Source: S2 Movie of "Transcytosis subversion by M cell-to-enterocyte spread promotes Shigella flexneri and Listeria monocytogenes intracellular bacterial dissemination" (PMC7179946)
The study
The authors grow human Caco-2 intestinal cells as a polarized layer and co-culture them with Raji B cells, which turns a minority into microfold (M) cells, the antigen-sampling cells of the gut lining; the rest are enterocytes. They infect the apical side with bacteria and film live by spinning-disc confocal microscopy.

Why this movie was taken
It follows wild-type Shigella flexneri (also carrying the AfaI adhesin so that it stays attached) in a cell identified beforehand as an M cell by wheat-germ agglutinin, not shown here. Four panels show the same field: FM4-64, a dye for host membranes (cyan in merge); Shigella expressing dsRed (red); villin-eYFP, a stably expressed actin-associated host protein enriched at the cell cortex (green); and the merge. The printed clock is time post-infection, counted from warming to 37°C: 30 to 85 min, one frame every 5 min. Gentamicin is added at 1 h to kill extracellular bacteria. Asterisks and arrowheads are authors' annotations. Scale bar 5 µm.

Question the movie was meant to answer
What do the bacteria do in and around the M cell over time, and how do host villin and membranes look near them?

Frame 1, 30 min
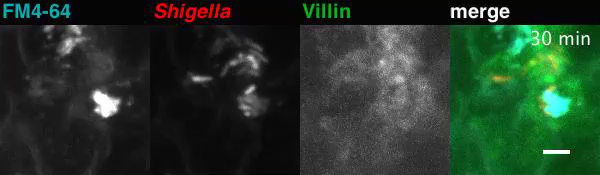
The M cell is a sampling portal in an otherwise sealed epithelium: it takes up luminal particles and normally carries them in vesicles to the basal side, where immune cells wait. Shigella is known to exploit this route. In other epithelial cells it uses a type III secretion system to drive its own uptake, breaks out of the vacuole, and recruits actin through IcsA to move through the cytosol and into neighbours. The movie can show whether bacteria in an M cell merely pass through in vesicles or also adopt this cytosolic life. FM4-64 labels membranes the dye can reach, and villin reports cortical, actin-rich structures.

At 30 min, bacteria are already gathered on or in the cell: several rods form an arc, others cluster beside a very FM4-64-rich mass, and one lies apart. That mass could be folded or ruffled membrane at an entry site, or dye-laden debris; the haze over it in the Shigella channel is probably FM4-64 bleed-through. Villin is diffuse and only modestly denser around the bacterial groups, with no distinct coat or tail. One optical plane cannot say which bacteria are internal, and gentamicin has not yet been added, so extracellular ones may still be alive.

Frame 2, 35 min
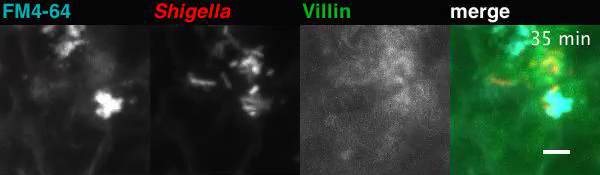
The bacteria in the arc are rearranging individually, while those beside the FM4-64-rich mass mostly hold their places. The arc has broken up into a tighter cluster, a dim rod now lies in the gap between it and the solitary bacterium, and another small bacterium has appeared on the cluster's far side. The solitary rod has only tilted slightly.

*Shigella* lacks functional flagella, so the host probably supplies most of this motion, through ruffling membrane, moving vacuoles or actin pushing on bacteria already in the cytosol. Bacteria shifting on the surface or drifting into focus could look the same, and five-minute gaps prevent tracing each rod. The contrast with the steady group suggests local differences in how bacteria are held, perhaps by adhesion or membrane folds.

Villin remains diffusely denser around the cluster, without a coat or tail behind the displaced rods, and no distinct FM4-64 rim encloses them. Neither vacuolar escape nor actin-based motility is therefore established.

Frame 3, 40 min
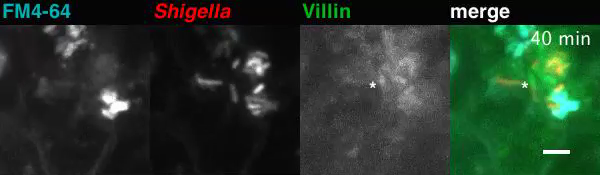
Villin is beginning to organise locally around bacteria instead of staying merely denser in their neighbourhood. Beside the authors' asterisk, a compact villin-rich patch abuts the cluster-facing pole of the rod in the gap. If this is the rod seen there at 35 min, it has moved about 2.7 µm relative to the cell layer, and the patch sits at its rear, where a young actin tail would be. Patchy, partly curved villin also surrounds the main cluster, probably cortical actin remodelled at entry folds or around a new vacuole. *Shigella* effectors are known to drive both in other epithelial cells. Displaced microvilli or folded apical surface could look similar, and no elongated tail is visible.

The solitary rod and the main groups move slightly together with the FM4-64-rich masses, so this is mostly movement of the whole cell layer or stage, not bacterial motility. The gap rod moves beyond that shift, although a bacterium entering focus could explain it. FM4-64 forms only a faint rounded haze at the main cluster, which could be dsRed bleed-through. It gives no clear vacuolar rim, so internalisation remains unproven.

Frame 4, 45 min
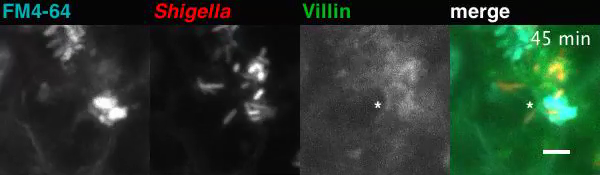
One bacterium now seems to be moving independently of its neighbours, with villin behind it. The rod that stood in the gap at 40 min is gone, and a similar rod marked by the asterisk lies obliquely about 4 µm away relative to the cell layer, while the solitary bacterium and the FM4-64-associated group merely follow the layer's drift. If this is the same rod, its net speed is about 0.8 µm/min. That is modest, but above the 0.01 µm/s used to score cytosolic motility in intestinal HT-29 cells [PMC4236203], and a five-minute gap hides pauses and turns.

A faint, curved villin-rich strand, about 3 to 4 µm long, runs from near the rod's rear pole back through the place it vacated. This is the first hint of an actin tail, and would mean the bacterium is already in the cytosol. The strand merges with the villin around the main cluster, so the edge of a cortical fold remains possible. FM4-64 shows no clear rim on the rod.

Villin around the main cluster still forms patchy, rounded contours, suggesting persistent cortical remodelling there, but the small patch near the gap is no longer distinct. The upper FM4-64-rich mass now resolves into rod-sized pieces, so it may include dye-stained, perhaps damaged bacteria as well as host membrane.

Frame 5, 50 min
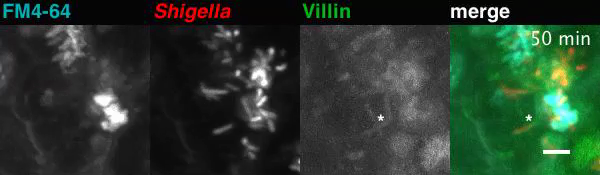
The M cell now has a villin-rich actin tail behind the asterisked bacterium. This rod has moved another 2.5 µm relative to the cell layer and turned to a shallower angle. A curved villin strand, about 7 µm long, leads from its rear end past the asterisk and then bends back through the positions the rod held at 45 and 40 min. Villin along the vacated path is what IcsA-driven actin assembly should leave behind a bacterium moving in the cytosol, and it extends the shorter strand of 45 min. The far part is faint and approaches the villin around the cluster, so a cortical fold could contribute. FM4-64 shows no rim around the rod, which is compatible with vacuolar escape but does not prove it.

Several more rods appear beside the cluster, below the FM4-64-rich mass and near the upper one. Five minutes is too short for division to explain this. Rounded villin-rich patches appear in the lower region at the same time, so a focal shift or bulging apical surface probably revealed many of them, though newly attached bacteria are possible before gentamicin.

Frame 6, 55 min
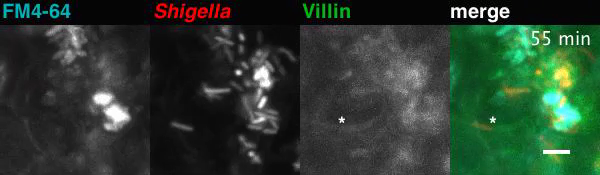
The asterisked bacterium is now probably driven by actin inside the host cytosol. It has travelled about 8 µm farther from the cluster in five minutes, at least 1.6 µm/min and well above its earlier pace, and its long axis has swung round, while the neighbouring rods and the main groups barely moved. A faint, gently curved villin strand trails from it for about 8 to 9 µm, along the path it has just vacated, where villin formed no strand at 50 min. A strand newly laid along the route is strong support for an actin tail. Villin can bind and bundle actin filaments, so it could mark such a tail. No FM4-64 rim encloses the rod, as expected after vacuolar escape.

The bacterium has reached the thin FM4-64 line that is probably the M cell's lateral border. Its front end overlaps the line in this plane, and the line is neither bent nor pushed out around it, so the rod may be pressing on the border or passing above or below it. The line is dimmer than at 50 min and the lower villin-rich mounds have faded, which suggests a slight focal shift that could also explain the extra rods beside the cluster.

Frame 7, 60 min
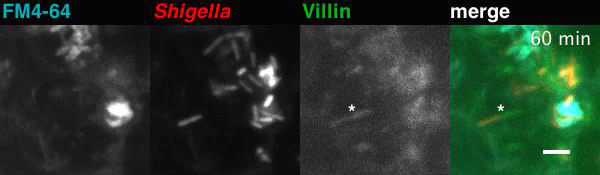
The asterisked bacterium keeps a clear actin tail while its advance stops. Villin forms a straight strand that continues for about 4 µm behind the rod, on its long axis and pointing toward the main cluster. At 55 min this strand was longer, curved and fainter; since then rod and strand have swung round together, which favours filaments attached to the bacterium over a cortical fold. The shortening suggests that the older, distant filaments have disassembled. A tail implies direct access to cytosolic actin, so vacuolar escape is now likely, and FM4-64 still shows no rim.

The rod itself has made little net progress, about 1 µm: its apparent shift back toward the cluster nearly matches that of its neighbours and the FM4-64-rich mass, so mostly the cell layer drifted. Its front end still touches the FM4-64 line that is probably a lateral border, so the membrane and junction may be resisting it. The line is not pushed out around the tip, and no crossing is evident.

The other bacteria mostly remain grouped without comparable tails. More separate rods near the upper group, and loss of one FM4-64 lobe, may reflect refocusing. Gentamicin is due only now.

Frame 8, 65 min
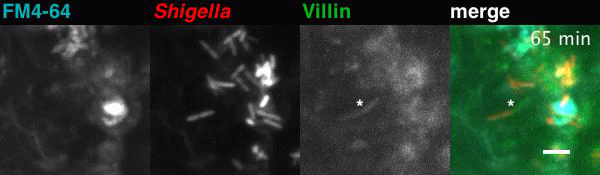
The asterisked bacterium keeps its actin tail but is not being pushed forward over this interval. Relative to the cell layer, which drifts slightly the other way, the rod has moved about 3 µm back toward the main cluster, tail side first. The villin-rich strand shifts with it and still extends about 4 µm from its rear pole, now curved but about as strong as before. This joint displacement strengthens the case for attached filaments, but simple propulsion would move the rod away from its tail. Probably the bacterium rebounded from resistance at the border, or was carried back by moving cytoplasm or a relaxing membrane. In HT-29 cells some membrane protrusions collapse and return the bacterium to the first cell [PMC4236203], but no protrusion was seen around this rod. The FM4-64 line, a likely lateral border, now lies farther ahead of it, so spread into a neighbour is not supported.

The rod has also lengthened, from about 4.2 µm at 55 min to 5.5 µm, through growth or by lying flatter in the plane. The rods beside the FM4-64-rich mass pivot into a roughly parallel pair. None shows a clear tail. Five minutes after gentamicin was due is too soon to judge killing.

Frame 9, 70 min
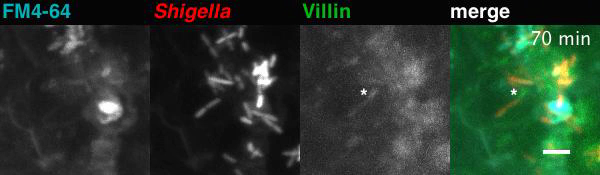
The asterisked bacterium is growing toward division while it is carried back toward the main cluster for a second interval. It is now about 6 µm long, against about 4 µm at 50 min, and narrows and dims at its middle, as expected of a rod forming a septum. Relative to the cell layer it has moved a little over 2 µm, tail side first, and its long axis has steepened, so the single rebound suggested at 65 min now looks too simple.

Villin still marks a strand beyond the pole nearer the cluster. It has shortened to about 3 µm but is no fainter, and it stays in line with the rod as the rod turns, so the tail is attached while its far end disassembles or tilts out of focus. Net propulsion is absent: cytoplasmic flow or a tail tethered to the surrounding actin network could be pulling the rod back, although five-minute gaps could hide a loop.

FM4-64 shows the likely lateral border more clearly, with the rod a few micrometres inside it and no bulge, so there is still no sign of spread. Rods beside the FM4-64-rich mass pivot without visible tails. Growth in the cytosol ten minutes after gentamicin was due would fit a bacterium shielded by the host cell.

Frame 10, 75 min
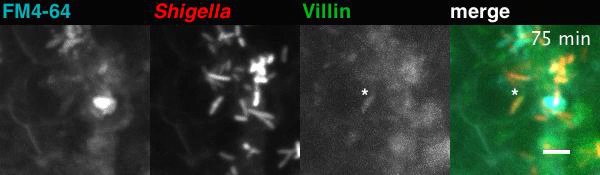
The asterisked bacterium is still in contact with host actin, but villin now lies along the rod itself and no strand extends beyond its pole. The tail seen at 70 min has therefore disassembled, leaving a villin coat, or has tilted so that it lies over the rod. Bleed-through of dsRed is unlikely, because similarly bright or brighter rods nearby give only a third to a half as much villin signal.

The rod's outer end has drawn in by about 3 µm relative to the cell layer, but its inner end by less than 1 µm. It measures about 3.8 µm instead of 6 µm, yet its peak dsRed has doubled and its total signal has not dropped. Half of it has therefore probably not left the plane: either the long rod has tilted, or two daughters of a division at the constriction now lie stacked. Neither needs propulsion, and no separated daughter is visible.

FM4-64 fills the rod's outline without the two bright edges of a membrane sleeve, so bleed-through is likely there. The known lateral border remains well away, but a second, fainter FM4-64 line now runs from it across the cell, about 2 µm beyond the rod's outer end, perhaps another border or a fold. Most other rods merely pivot.

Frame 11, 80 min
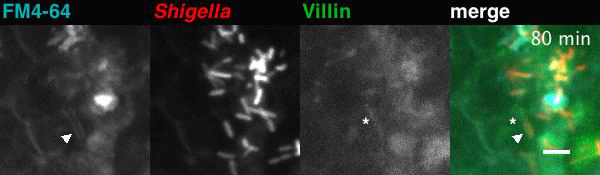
The asterisked bacterium has probably divided, and one daughter is now being pushed by actin inside a membrane sleeve. Where one rod lay at 75 min, two lie apart, about 2.9 and 3.3 µm long, together matching the 6 µm constricted rod of 70 min. One lies about 2 µm away beside the formerly solitary bacterium, the other about 6 µm away on the opposite side, while neighbouring rods barely shift. Five-minute gaps still allow a newcomer from another plane.

The authors' marks follow the distant rod. At the arrowhead, two parallel FM4-64 lines about 1.5 µm apart flank this rod and continue some 3 µm behind it, the first close membrane outline around it. Between them, behind the rod, villin forms a faint strand on the sleeve's axis. A membrane finger containing a bacterium and its actin tail is what a protrusion looks like during spread between other epithelial cells [PMC4786538]. The sleeve opens near the faint FM4-64 line that lay just beyond the rod at 75 min. If that line is a cell border, the protrusion is pushing into a neighbour; if it is a fold, the rod could still lie over the M cell. FM4-64 still outlines the rod, so there is no sign of release into another cytosol.

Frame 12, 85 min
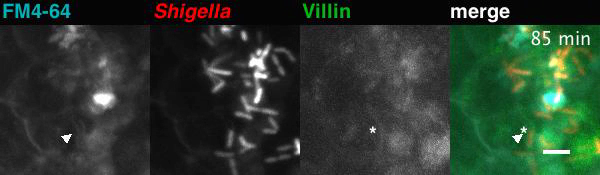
The bacterium followed by the authors is still advancing, with membrane close behind it. The rod moves about 2 µm farther along the line of the sleeve and straightens, while nearby rods barely shift, so cell-layer drift cannot explain it. Behind its rear pole FM4-64 still shows a paired, now shorter and curved outline, and fainter traces run alongside the rod. The protrusion is therefore probably still elongating and connected at its base, with part of it out of the plane or its neck narrowing behind the bacterium. A refocused membrane fold remains possible. Closure into a neighbour's vacuole is not shown, and five minutes would be early: in HT-29 cells bacteria spent about 36 minutes in protrusions before a vacuole formed [PMC4236203].

Villin between the paired lines has faded nearly to background, so continuing actin propulsion is inferred from the movement and from the strand seen at 80 min. The other probable daughter stays beside the formerly solitary bacterium and only turns.

Near the main cluster, rods lying end to end come into view, too suddenly for growth alone to explain. Most other bacteria merely pivot.

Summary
M cells normally carry luminal particles across the epithelium in vesicles, but here at least one *Shigella* probably reached the cytosol, used host actin, divided and entered a membrane protrusion. At 30 min, bacteria already clustered at the M cell beneath diffuse villin. By 40 min, villin formed patchy contours around them, suggesting cortical remodelling, although entry itself was not resolved. From 40 to 55 min, one rod left the cluster, fastest in the last interval (about 8 µm in 5 min). A villin-rich strand trailed it from 45 min and lay along its vacated path at 50 and 55 min, as expected of an actin tail and therefore of vacuolar escape. At 55 and 60 min the rod's front met a probable lateral border. It was then carried back, tail first, until 70 min, while its tail shortened from 8 or 9 µm to about 3 µm. Meanwhile it lengthened to 6 µm and constricted. At 75 min villin lay along the rod without a tail beyond it. At 80 min two rods of about 3 µm lay apart. One was flanked by paired FM4-64 lines, with villin between them behind it, and advanced 2 µm by 85 min.

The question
The movie answers much of this. Bacteria probably do more than transit the M cell in vesicles: at least one becomes cytosolic and builds an actin tail, best shown by villin behind the displaced rod at 50 to 65 min without an FM4-64 rim. Around most other bacteria, villin stays patchy and they merely pivot. At 80 and 85 min, host membrane forms a sleeve around a probable daughter, most likely an actin-driven protrusion. Vacuole rupture is not reported here; a companion movie of another M cell shows it by galectin-3 recruitment. Release into a neighbour is not shown, the border being crossed is uncertain, and five-minute gaps leave some doubt about identity after 75 min.

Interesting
1. The tailed bacterium moves tail-first by about 5 µm from 60 to 70 min, after touching a probable border. Its tail may be tethered to host actin, flowing cytoplasm may carry it, or the resisting membrane may push it back, as when protrusions collapse in HT-29 cells [PMC4236203]. Confidence is good for the movement and low for the cause. Fast 3D imaging with F-actin and plasma-membrane reporters, and an *icsA* mutant, would test this.

2. The tailed rod grows from about 4 µm at 50 min to 6 µm at 70 min, constricts, and is replaced at 80 min by two rods of about 3 µm. This suggests division inside the M cell, continuing after gentamicin. Confidence is moderate, because tilting changes apparent length and rods can enter focus. Z-stacks with a division or growth-dilution reporter would decide.

3. Near the upper group, rod-sized FM4-64-rich bodies have little matching dsRed, while bright dsRed rods mostly lack FM4-64 outlines. The former may be exposed or damaged bacteria, the latter shielded inside the cell. Confidence is low, since folded membrane is possible. Antibody labelling of extracellular bacteria before permeabilisation, plus a viability reporter, would separate these.

